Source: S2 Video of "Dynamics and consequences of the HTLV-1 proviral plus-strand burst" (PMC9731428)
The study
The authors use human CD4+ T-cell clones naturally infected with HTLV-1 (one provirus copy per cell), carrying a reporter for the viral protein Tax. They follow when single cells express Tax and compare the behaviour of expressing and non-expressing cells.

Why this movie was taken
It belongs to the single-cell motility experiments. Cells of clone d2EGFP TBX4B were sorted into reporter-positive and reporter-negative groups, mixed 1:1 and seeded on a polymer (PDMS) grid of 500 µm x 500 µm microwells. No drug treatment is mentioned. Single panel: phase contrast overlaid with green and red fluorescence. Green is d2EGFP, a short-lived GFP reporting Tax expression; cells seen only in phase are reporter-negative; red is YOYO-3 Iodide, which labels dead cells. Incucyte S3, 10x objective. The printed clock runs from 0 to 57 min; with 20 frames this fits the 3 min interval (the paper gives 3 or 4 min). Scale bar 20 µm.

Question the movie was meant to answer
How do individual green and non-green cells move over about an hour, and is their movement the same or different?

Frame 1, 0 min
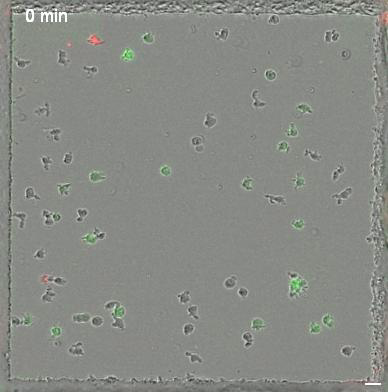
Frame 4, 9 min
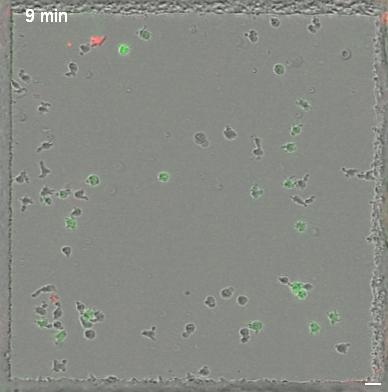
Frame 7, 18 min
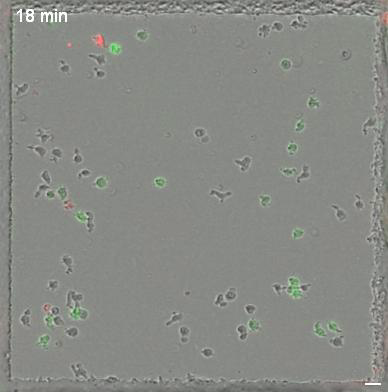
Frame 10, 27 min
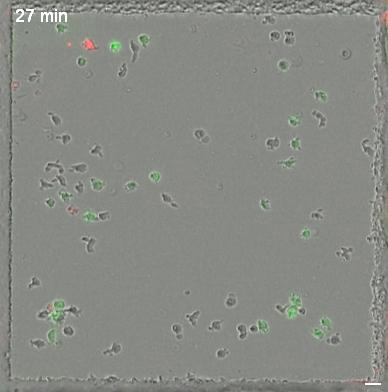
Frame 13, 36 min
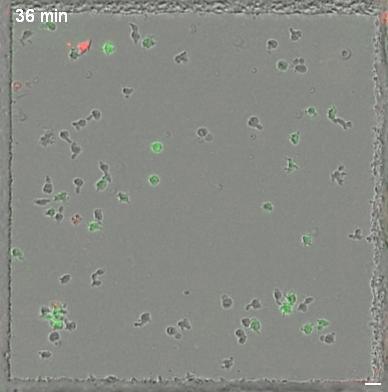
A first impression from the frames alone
One positive serves as its own before-and-after control: nearly stationary for 33 min, then displaced once a negative stays attached. Frames: this positive ends within roughly 15 µm of its start for about 33 min while reshaping. A negative touches it at about 12-15 min and leaves without taking it along. At 36 min a negative is attached by a narrow contact. The pair then stays together to 57 min, and the positive shifts roughly 50 µm, stretching into a leaf shape around 45 min. The notes report towing but not this same-cell switch or the earlier failed contact. Inference: contact alone is not enough; a particular kind of attachment, perhaps at the negative's rear, may be needed to transmit force. Alternatively, contact may restore polarity in the positive, or the positive may have begun crawling by chance.

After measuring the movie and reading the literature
A slow infected T cell apparently towed
One T cell making the HTLV-1 protein Tax stayed near one place for about half an hour, then moved roughly 50 micrometres once a faster non-expressing cell attached by a narrow stalk, heading toward that partner at every step, as if towed.

Limits first. No marker in this movie shows force or polarity, frames are 3 minutes apart, and the before-and-after switch is one cell in one microwell.

Cells of this HTLV-1 clone that make Tax (green) crawl slowly; their Tax-negative sisters crawl fast. One green cell stayed within 16 µm of its start for 33 minutes at 1.3 µm/min. At 36 minutes a negative is joined to it by a narrow stalk; over the next 21 minutes it averaged 3.9 µm/min and ended 55 µm away. Drift was under 1 px. Its largest 15-minute shift, 51 µm, exceeds the 36 µm maximum of green cells with no negative near. As the cell was picked for switching, its speed p-values carry little weight.

Direction is better evidence. Seven of seven steps head toward the negative, which moves away in six of seven. That is how a towed cell would move. It is also how a cell following its partner would move, and any two cells that stay together must move partly alike. A stricter shuffle favours the true pairing in this cell (6 of 6), but seven steps cannot reach significance. Two other pairs lean the same way (14 of 19 and 4 of 4 steps) without passing that shuffle, and one of them was moving before it was attached. I put towing at about 65%.

Two parts of the first reading change. The failed contact at 12-15 minutes is only a near-touch, so it is not a control. The pair is clearly joined until about 54 minutes, not 57.

Contact does not generally speed green cells: 1.80 against 1.60 µm/min, p=0.13. One lower-middle green cell beside rounder, slow negatives moves no more than free cells. In S1, two green cells with tethered negatives stay within about 27 µm, and the only far mover of 26 had no lasting partner in the frames shown. So contact alone is not enough, but whether rear attachment, grip on the surface or partner vigour decides is untested.

The source paper reports slow green cells, notes mixed clumps citing this video, and suggests that green cells are slow because they stick to the polymer. I found no towing and no split by contact in the text and Figs 4, 5, S7 and S8. NK cells dragging targets are already reported. What remains is a single tracked example between Tax-off and Tax-on sisters: a new case of a known kind, and a caution for pooled motility tracks.

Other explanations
1. The positive regains polarity and follows the negative (about 17%). For: leaf shape at 45 min; following gives the same directions and lag; pair D moved before attachment. Against: A is round at 51 min, with no lasting leading edge seen.
2. Chance start of crawling coinciding with contact (about 13%). For: chosen post hoc; free positives reach 36 µm in 15 min; contact is not faster overall. Against: 7 of 7 steps toward the partner through a change of course.
3. The positive drives and the negative is carried (about 3%). Against: it moves toward, not away from, the partner.
4. Drift, flow or mis-tracking (about 2%). Against: drift under 1 px; A followed in every frame.

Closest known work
Nearest: PMC3945532 (opened). NK cells that stay attached but seek to migrate away were occasionally seen to drag target cells (data not shown). Same: a motile lymphocyte dragging an attached cell in microwells. Different: NK cells and 293T targets; no before/after track. What is left as new: one tracked before/after example between Tax-off and Tax-on cells of one HTLV-1 clone.
PMC2965768 (opened): HIV-infected T cells contact targets preferentially by their uropods. Different: the expressing cell's rear makes the contact; no towing in the passages read.
PMC3937318 (opened): Tax-induced Gem raises migration and conjugates. Different: population assays.
PMC9731428 (source, opened): slower positives and mixed clumps, reported separately.
B-T motile conjugates are a lead from memory only; searches did not return that paper.

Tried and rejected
Drift: rejected. Automatic contact scoring of all positives: no speed gain (p=0.13); dropping the stationary lower-middle cell gives 2.71 vs 1.60 µm/min, p=0.014, but that drop is post hoc and is not used as evidence. Circular-shift null: A passes but is too short for significance; B and D do not pass. S1 as a repeat of the onset: frames too sparse; no clear towing found. Twelve-to-fifteen-minute contact as a same-cell control: rejected, near-touch only. Literature searches found no report of towing between HTLV-1 pairs.

